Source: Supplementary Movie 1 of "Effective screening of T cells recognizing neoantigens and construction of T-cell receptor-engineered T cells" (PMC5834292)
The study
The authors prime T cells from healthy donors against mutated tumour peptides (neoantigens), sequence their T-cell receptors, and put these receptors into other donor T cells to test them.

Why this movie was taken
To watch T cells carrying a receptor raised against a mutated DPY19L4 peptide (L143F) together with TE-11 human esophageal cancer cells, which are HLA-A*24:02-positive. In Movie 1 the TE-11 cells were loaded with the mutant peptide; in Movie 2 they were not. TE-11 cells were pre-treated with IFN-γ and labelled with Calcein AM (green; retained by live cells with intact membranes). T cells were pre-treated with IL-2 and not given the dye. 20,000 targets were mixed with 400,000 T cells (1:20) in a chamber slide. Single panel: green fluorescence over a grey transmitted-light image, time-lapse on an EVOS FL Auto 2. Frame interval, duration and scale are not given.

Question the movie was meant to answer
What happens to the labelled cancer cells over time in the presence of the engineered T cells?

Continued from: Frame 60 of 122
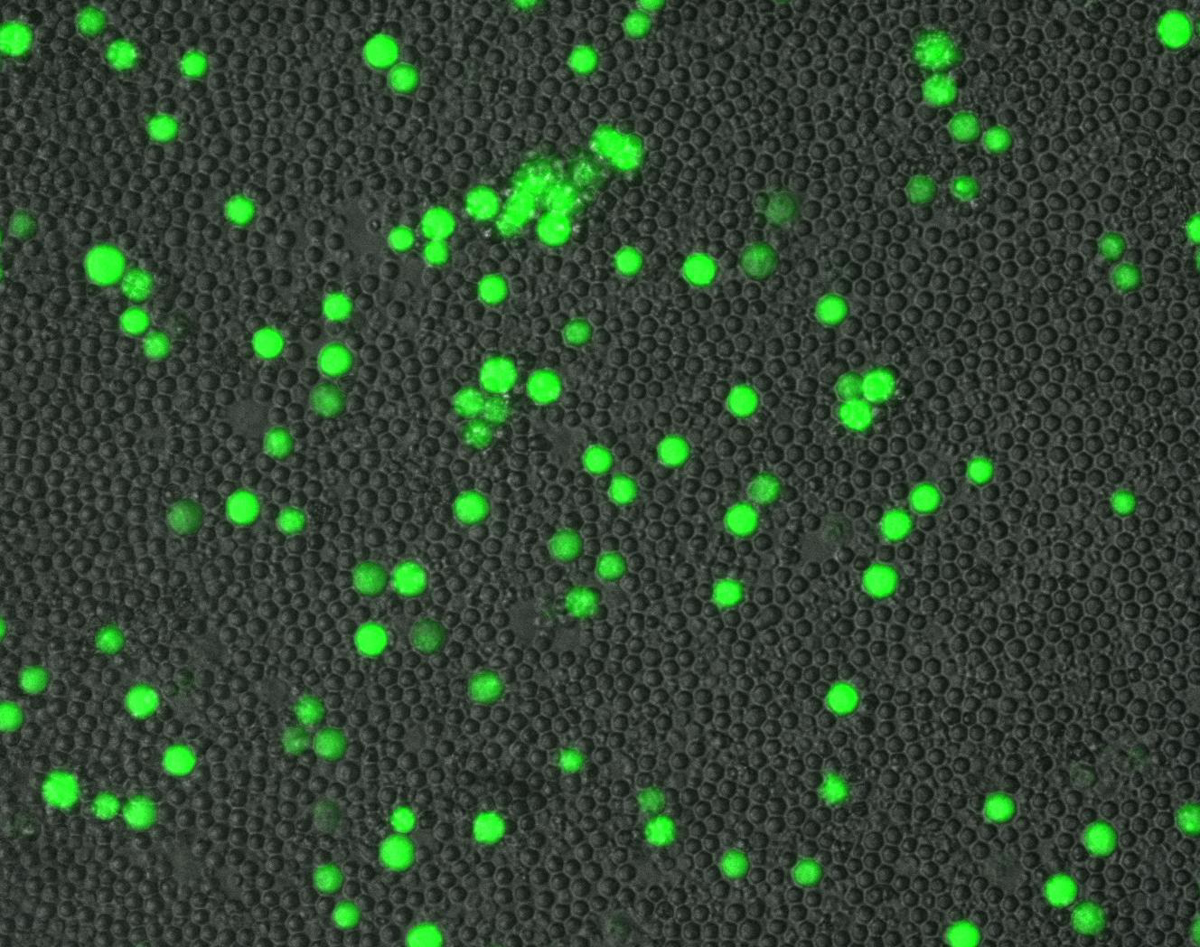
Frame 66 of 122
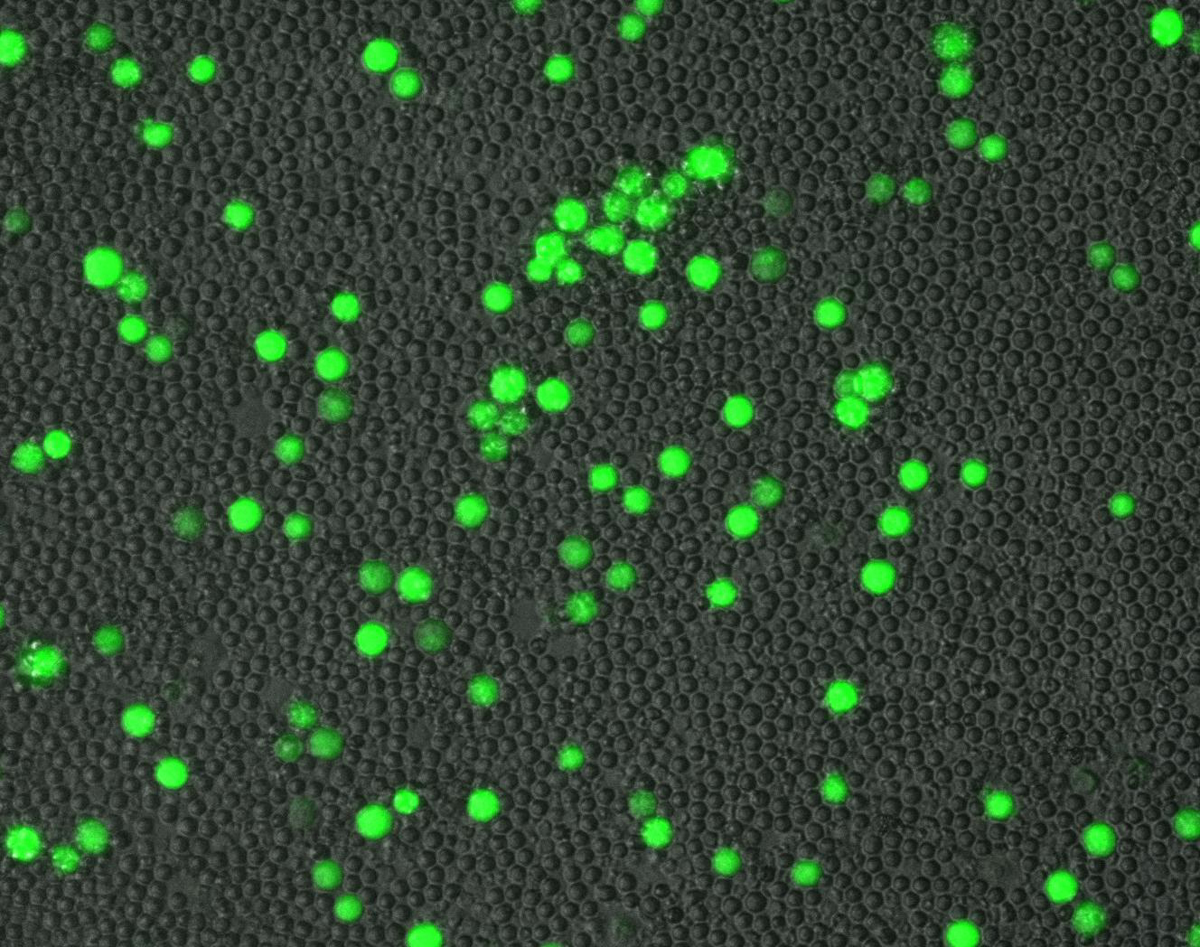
The linked T cells are probably still moving TE-11 targets around, without lysing more of them, and the raft's crowding has proved reversible. Its rough core separates between frames 61 and 63 into distinct bodies that still hold calcein. The merged outline in my last note therefore came mostly from overlap or defocus, not shared membrane damage. The raft keeps advancing and its trailing targets travel farther than its front, closing the gap behind them. That probably reflects slack in the T-cell network being taken up, with T cells refilling the vacated space.

Ahead, another pair of targets moves toward the oncoming raft. Far from it, two targets are pressed into a rough clump by frame 66, while two bright targets enter the view and a nearby trio shifts the other way. Several local pulling centres explain this better than bulk drift.

One old ghost fades further, consistent with continued leakage, but I see no clear new rupture. Close packing with T cells still doesn't guarantee prompt killing.

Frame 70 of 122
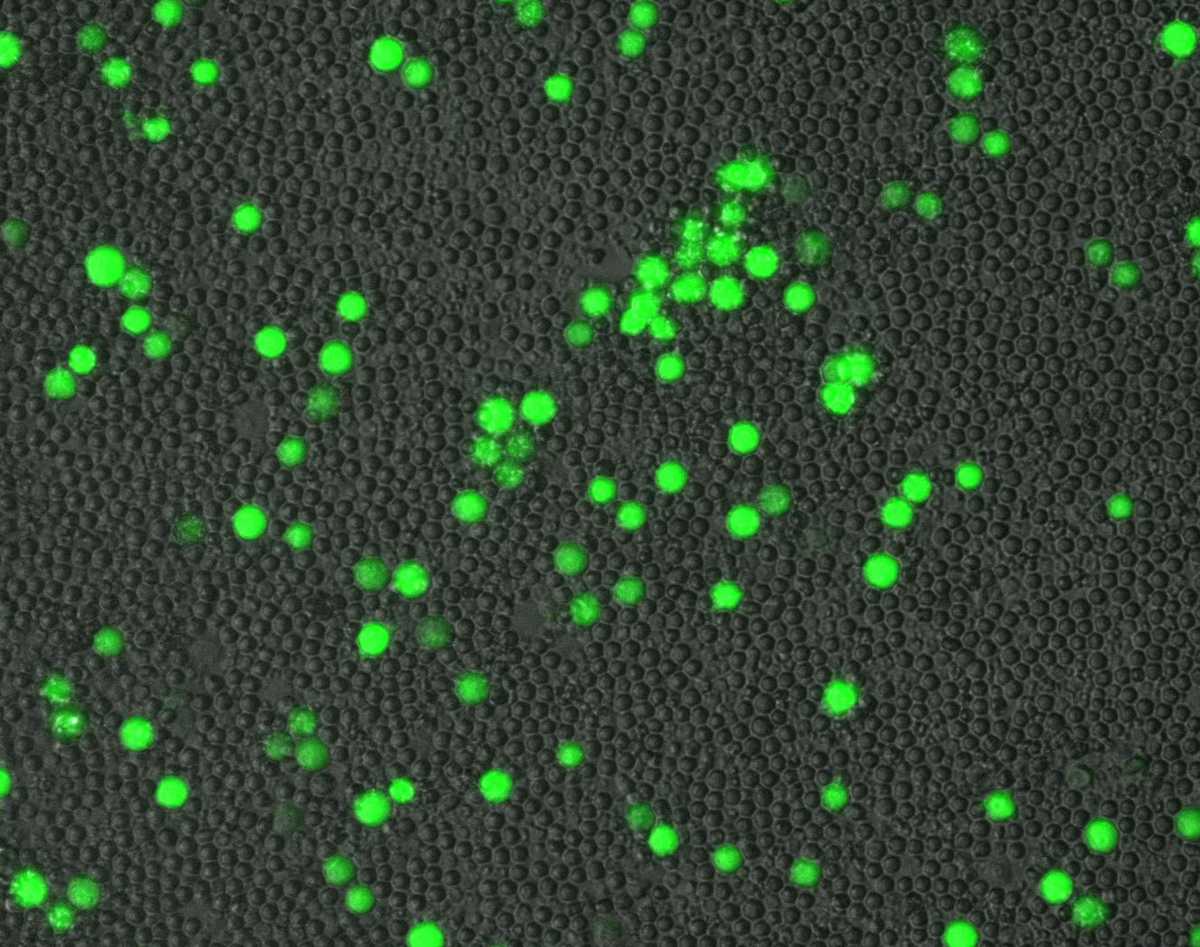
The linked T cells probably keep hauling the raft, and its trailing targets again outrun its front, so the band of TE-11 cells shortens and swings around its slow leading pair. A smooth gap opens behind. A dim target nearly stands still while the raft closes on it, and a bright target and a trio on the far side move toward the raft. That fits local T-cell tension better than drift of the whole layer.

The clump far from the raft separates by frames 68–69 into two bodies that still hold calcein, so overlap explains much of its merged look; both remain lumpy, so early blebbing is possible.

One isolated target now has a faint, irregular extension beside a smaller bright body, perhaps a large bleb or a fragmenting cell. An already dim target fades further, probably through continued leakage. Nearly all others stay bright or only slightly dimmed, so killing remains sparse and not clearly tied to gathering.

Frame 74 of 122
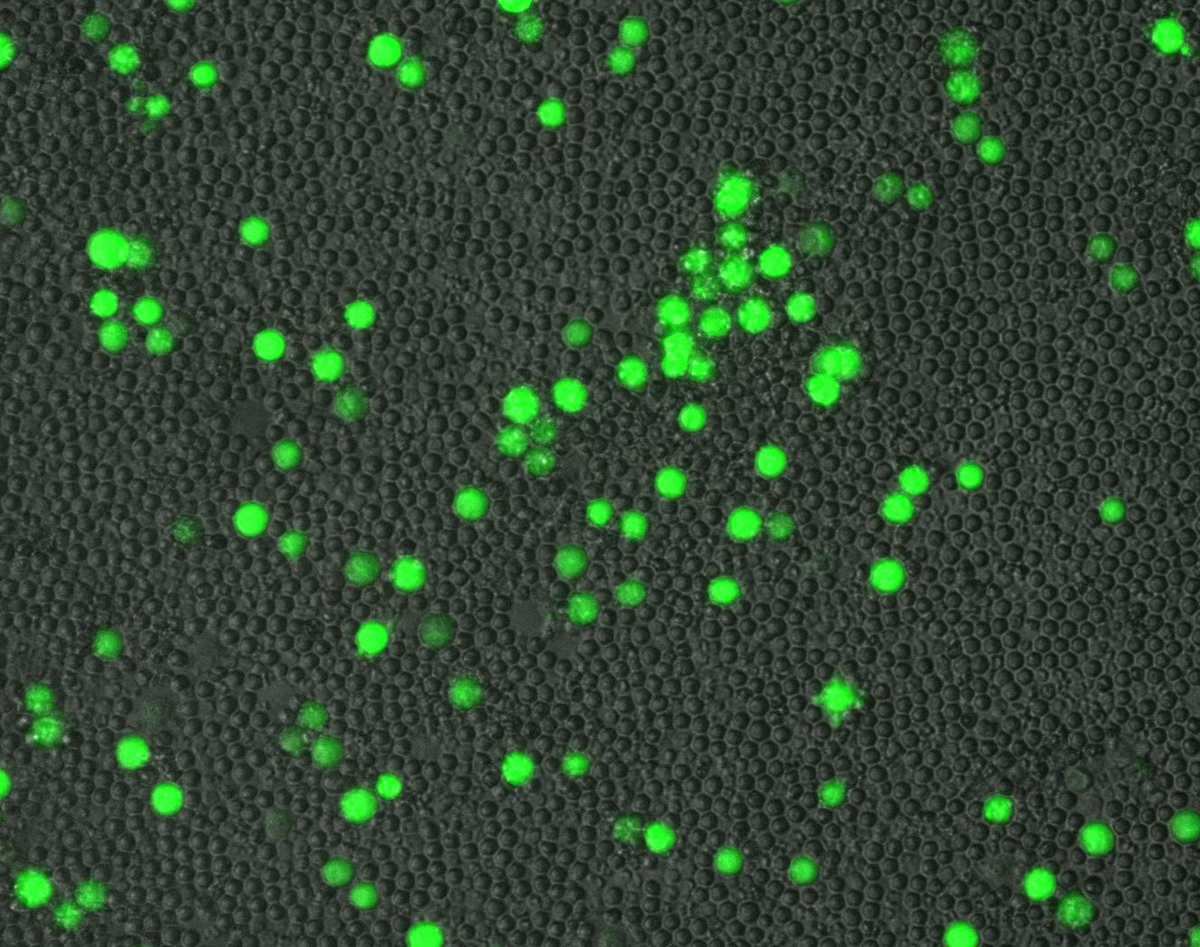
The T cells probably keep gathering targets, but the clearest change is in TE-11 cells dying outside the raft. The isolated target with the irregular extension breaks into several calcein-filled bodies, making fragmentation likelier than a single bleb. Another lone target, only lightly scalloped at frame 70, pushes out lobes around its edge and is star-shaped by frames 73–74 while still bright. That fits actomyosin-driven apoptotic blebbing before the membrane fails, although neighbouring T cells may be moulding it. A third, already dim, becomes grainier and fainter, probably through leakage. No T-cell synapse is resolved at any of them.

The raft's trailing side keeps swinging the same way, more slowly, while its leading pair moves little and overlaps again. One bright target slides past a dim neighbour that stays in place, so linkage is selective or loose. The former group of four and a companion move toward the raft, and far away two pairs meet to form a new cluster. Pulling therefore remains local, and most gathered targets still hold calcein.

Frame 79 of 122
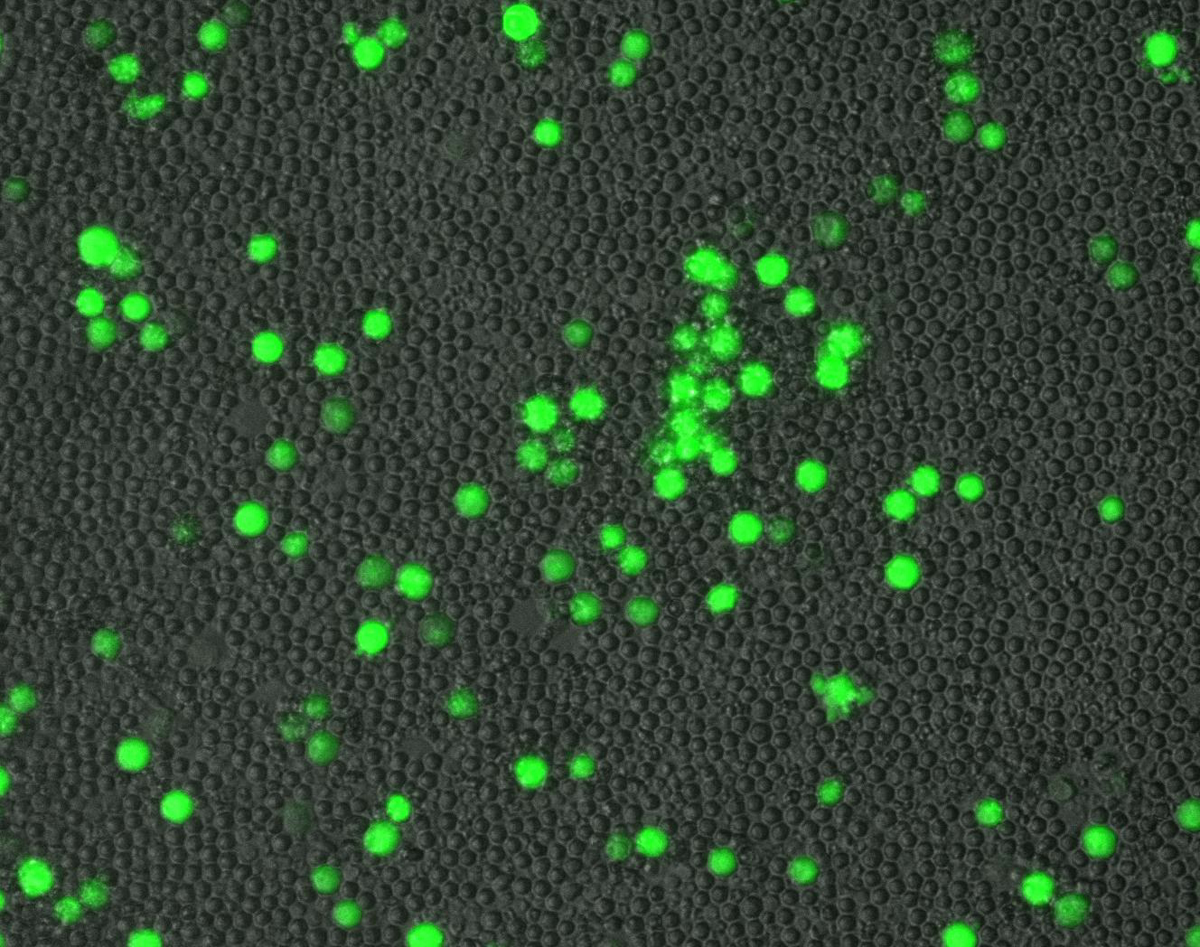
The T cells are probably still hauling the raft while one TE-11 cell goes further through an apoptosis-like breakdown. The star-shaped target's lobes enlarge unevenly into an irregular, several-lobed mass by frame 79 that remains bright. Its membrane has therefore not leaked most of its calcein, and continued deformation favours blebbing over brief pressure from T cells, though the trigger remains unseen.

The long side of the raft advances steadily, catching a target beside its front and reaching another that scarcely moves. Bulk drift would have carried that stationary cell too, so local pulling through linked T cells still fits better. The caught target turns rough and dimmer over frames 77–79 as it joins; covering, defocus or early leakage could explain this.

The fragmented target's pieces now form one elongated body, making my fragmentation reading less secure; its bodies may have been overlapping lobes or neighbouring cells. Most other targets retain dye, so killing remains sparse.

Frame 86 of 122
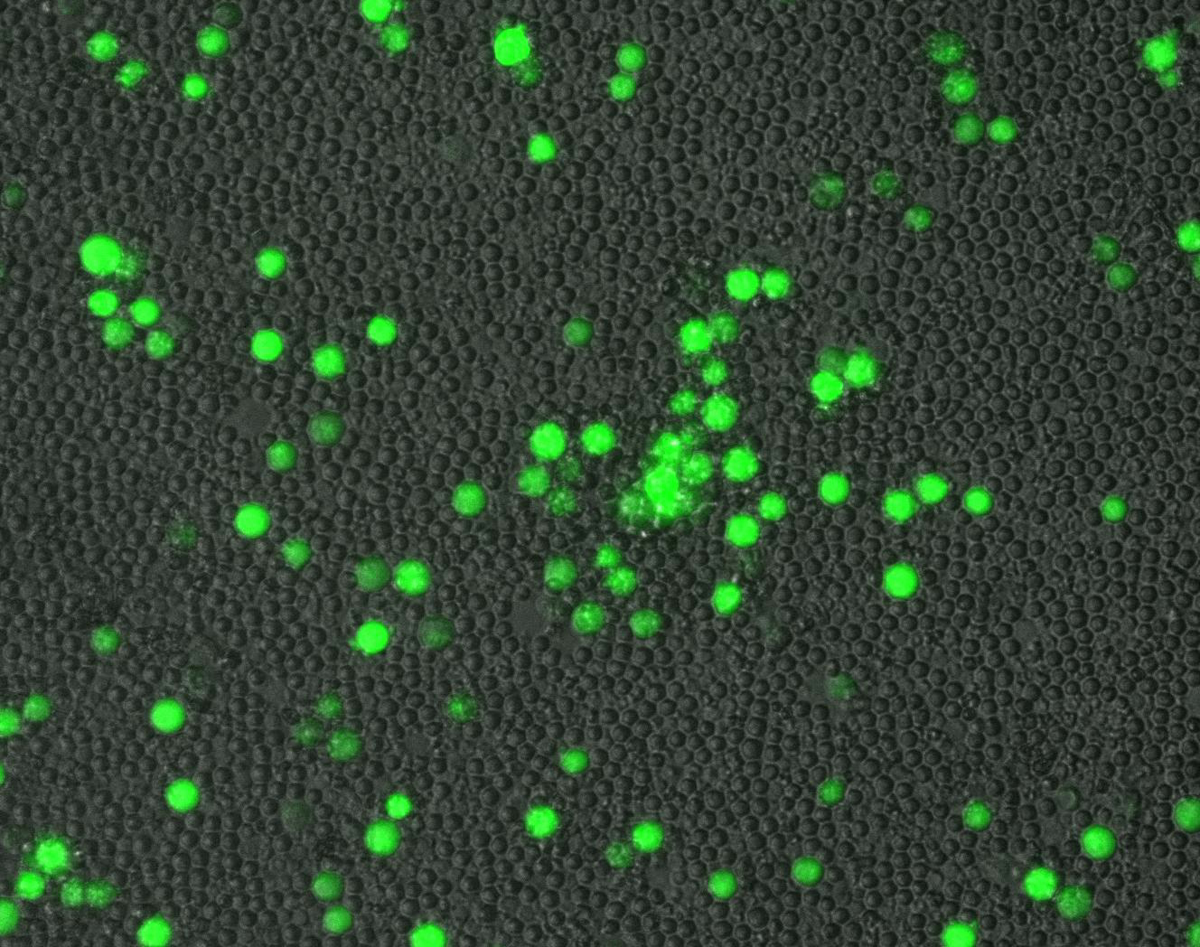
One TE-11 cell now completes the clearest death so far: the many-lobed target stays bright through frame 81, has lost much of its calcein by 83 and most by 84, and is a faint remnant by frame 86. A smooth, pale area is left beside that remnant, probably the swollen, emptied cell body. Its membrane held through prolonged blebbing, then failed quickly, as expected of apoptosis ending in secondary membrane rupture. T-cell killing is plausible, but the trigger remains unseen. An already dim target beside the raft also fades almost completely over frames 79–81, and another far from it by about frame 84, probably through further leakage.

The T cells meanwhile probably drive the compaction of one end of the raft into a dense, rough mass while its other end follows. Speckles and a diffuse halo around that mass could be blebs or debris from dying targets, but stacking and defocus could also produce them, and earlier crowding proved reversible. One small target leaves the raft and joins a bright neighbour, so attachments there remain breakable. Most targets elsewhere still hold calcein, so killing is still asynchronous and limited.

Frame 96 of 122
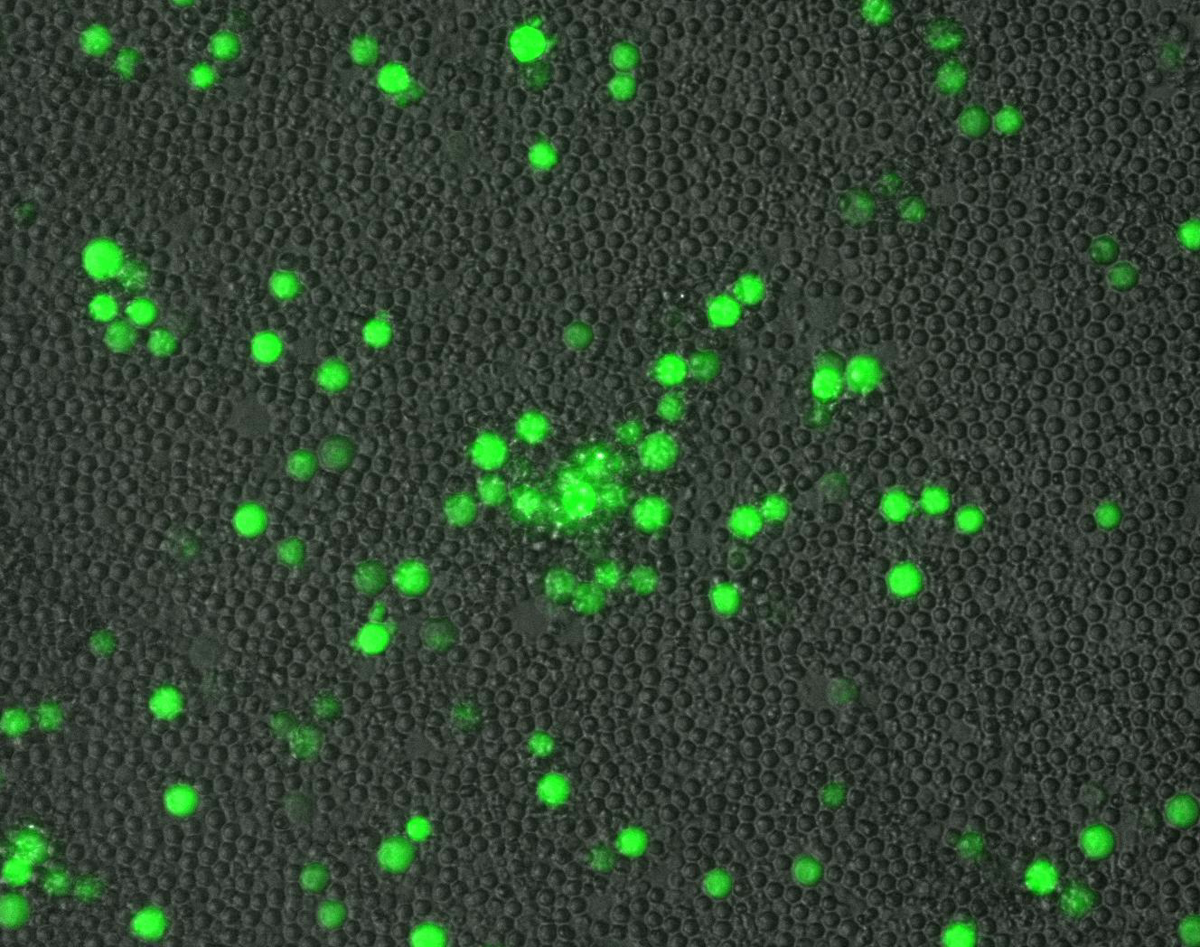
Three more TE-11 cells lose membrane integrity, by different routes. The lumpy target near the edge of the view puts out buds, roughens and fades over frames 86–91, probably blebbing before it leaks. A round, lone target beside the raft is bright through frame 94, but small bodies appear at its edge from about frame 93; it dims at 95 and is a faint ghost by 96, with a smooth, pale area around it. That is a brief phase of probable blebbing followed by abrupt rupture, which perforin pores or rapid apoptosis could give; no T-cell synapse is resolved. Its neighbours stay bright, which excludes bleaching. A third, already dim, empties more slowly over frames 93–98 or so.

The T cells probably haul the raft onward, and its dense core now stays rough and speckled for ten frames. Sustained blebbing or debris is therefore likelier than after the earlier, reversible crowding, but stacking still hides single cells. Five targets behind close up toward it, and the raft reaches a nearly stationary target ahead.

In a separate trio, one target gains a ragged, calcein-filled extension from about frame 89, probably a bleb or fragment. Another lone target stays bright while a knob grows from its edge by frame 96. In a distant cluster, another turns grainy and dims, suggesting damage. Killing seems more frequent now, but most targets survive.

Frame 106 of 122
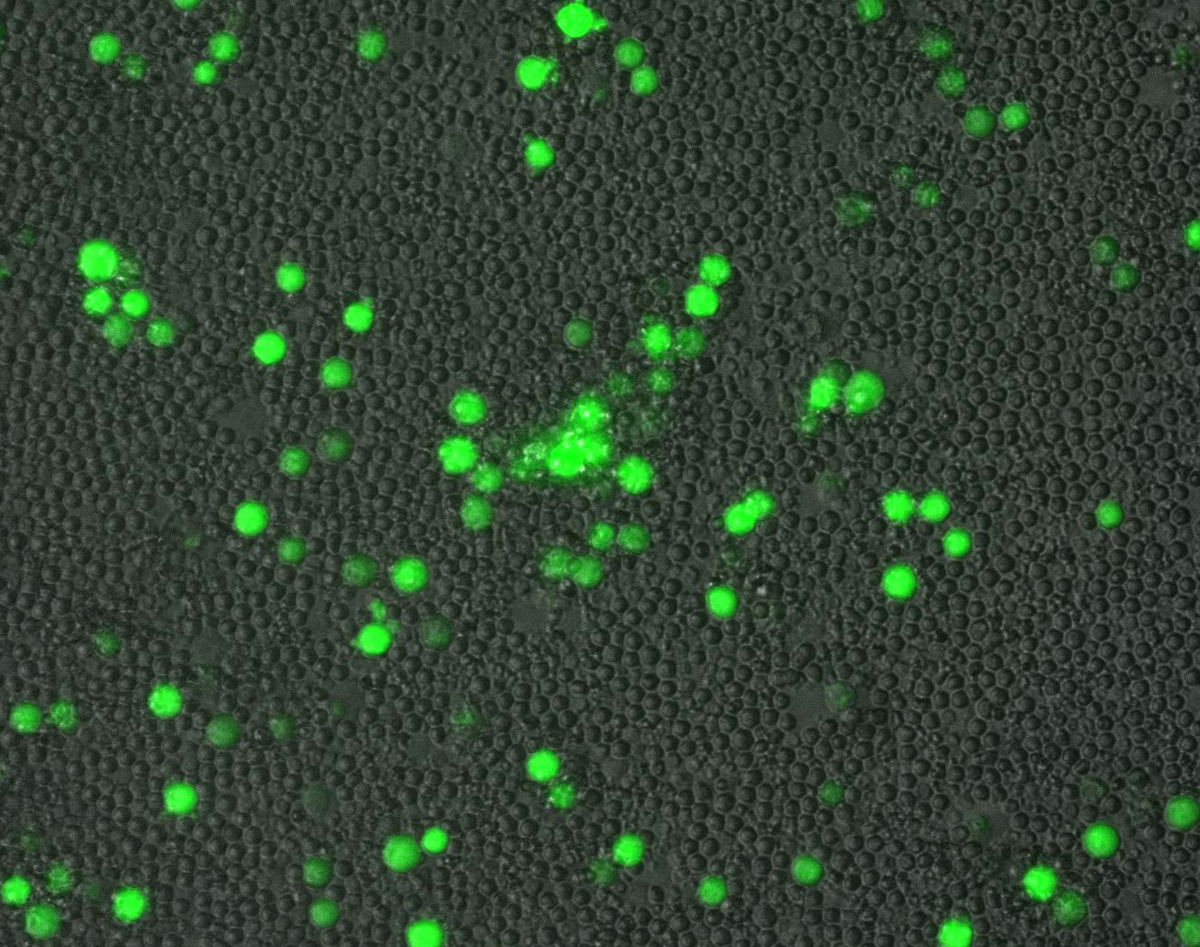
Killing has now reached the raft: one of its large, scalloped TE-11 cells fades from about frame 99, is a hazy ghost by 103–104 and is nearly gone at 106. It sits at the edge of the core while bright raft members beside it hold their calcein, so progressive membrane leakage explains this better than covering or defocus. A smaller neighbour also turns grainy and dims. This supports T-cell killing within the aggregate, although clustering alone doesn't identify the lethal contact.

In the distant cluster, the grainy target loses most of its dye by about frame 101 and a companion dims, confirming the damage suspected earlier. A lone, already dim target also fades to a remnant.

The core still looks rough, but distinct bright bodies emerge and its halo narrows, so the halo came at least partly from stacking or defocus. Elsewhere one bright target travels several cell diameters while its neighbour barely moves, probably pulled by T cells. Most targets remain intact.

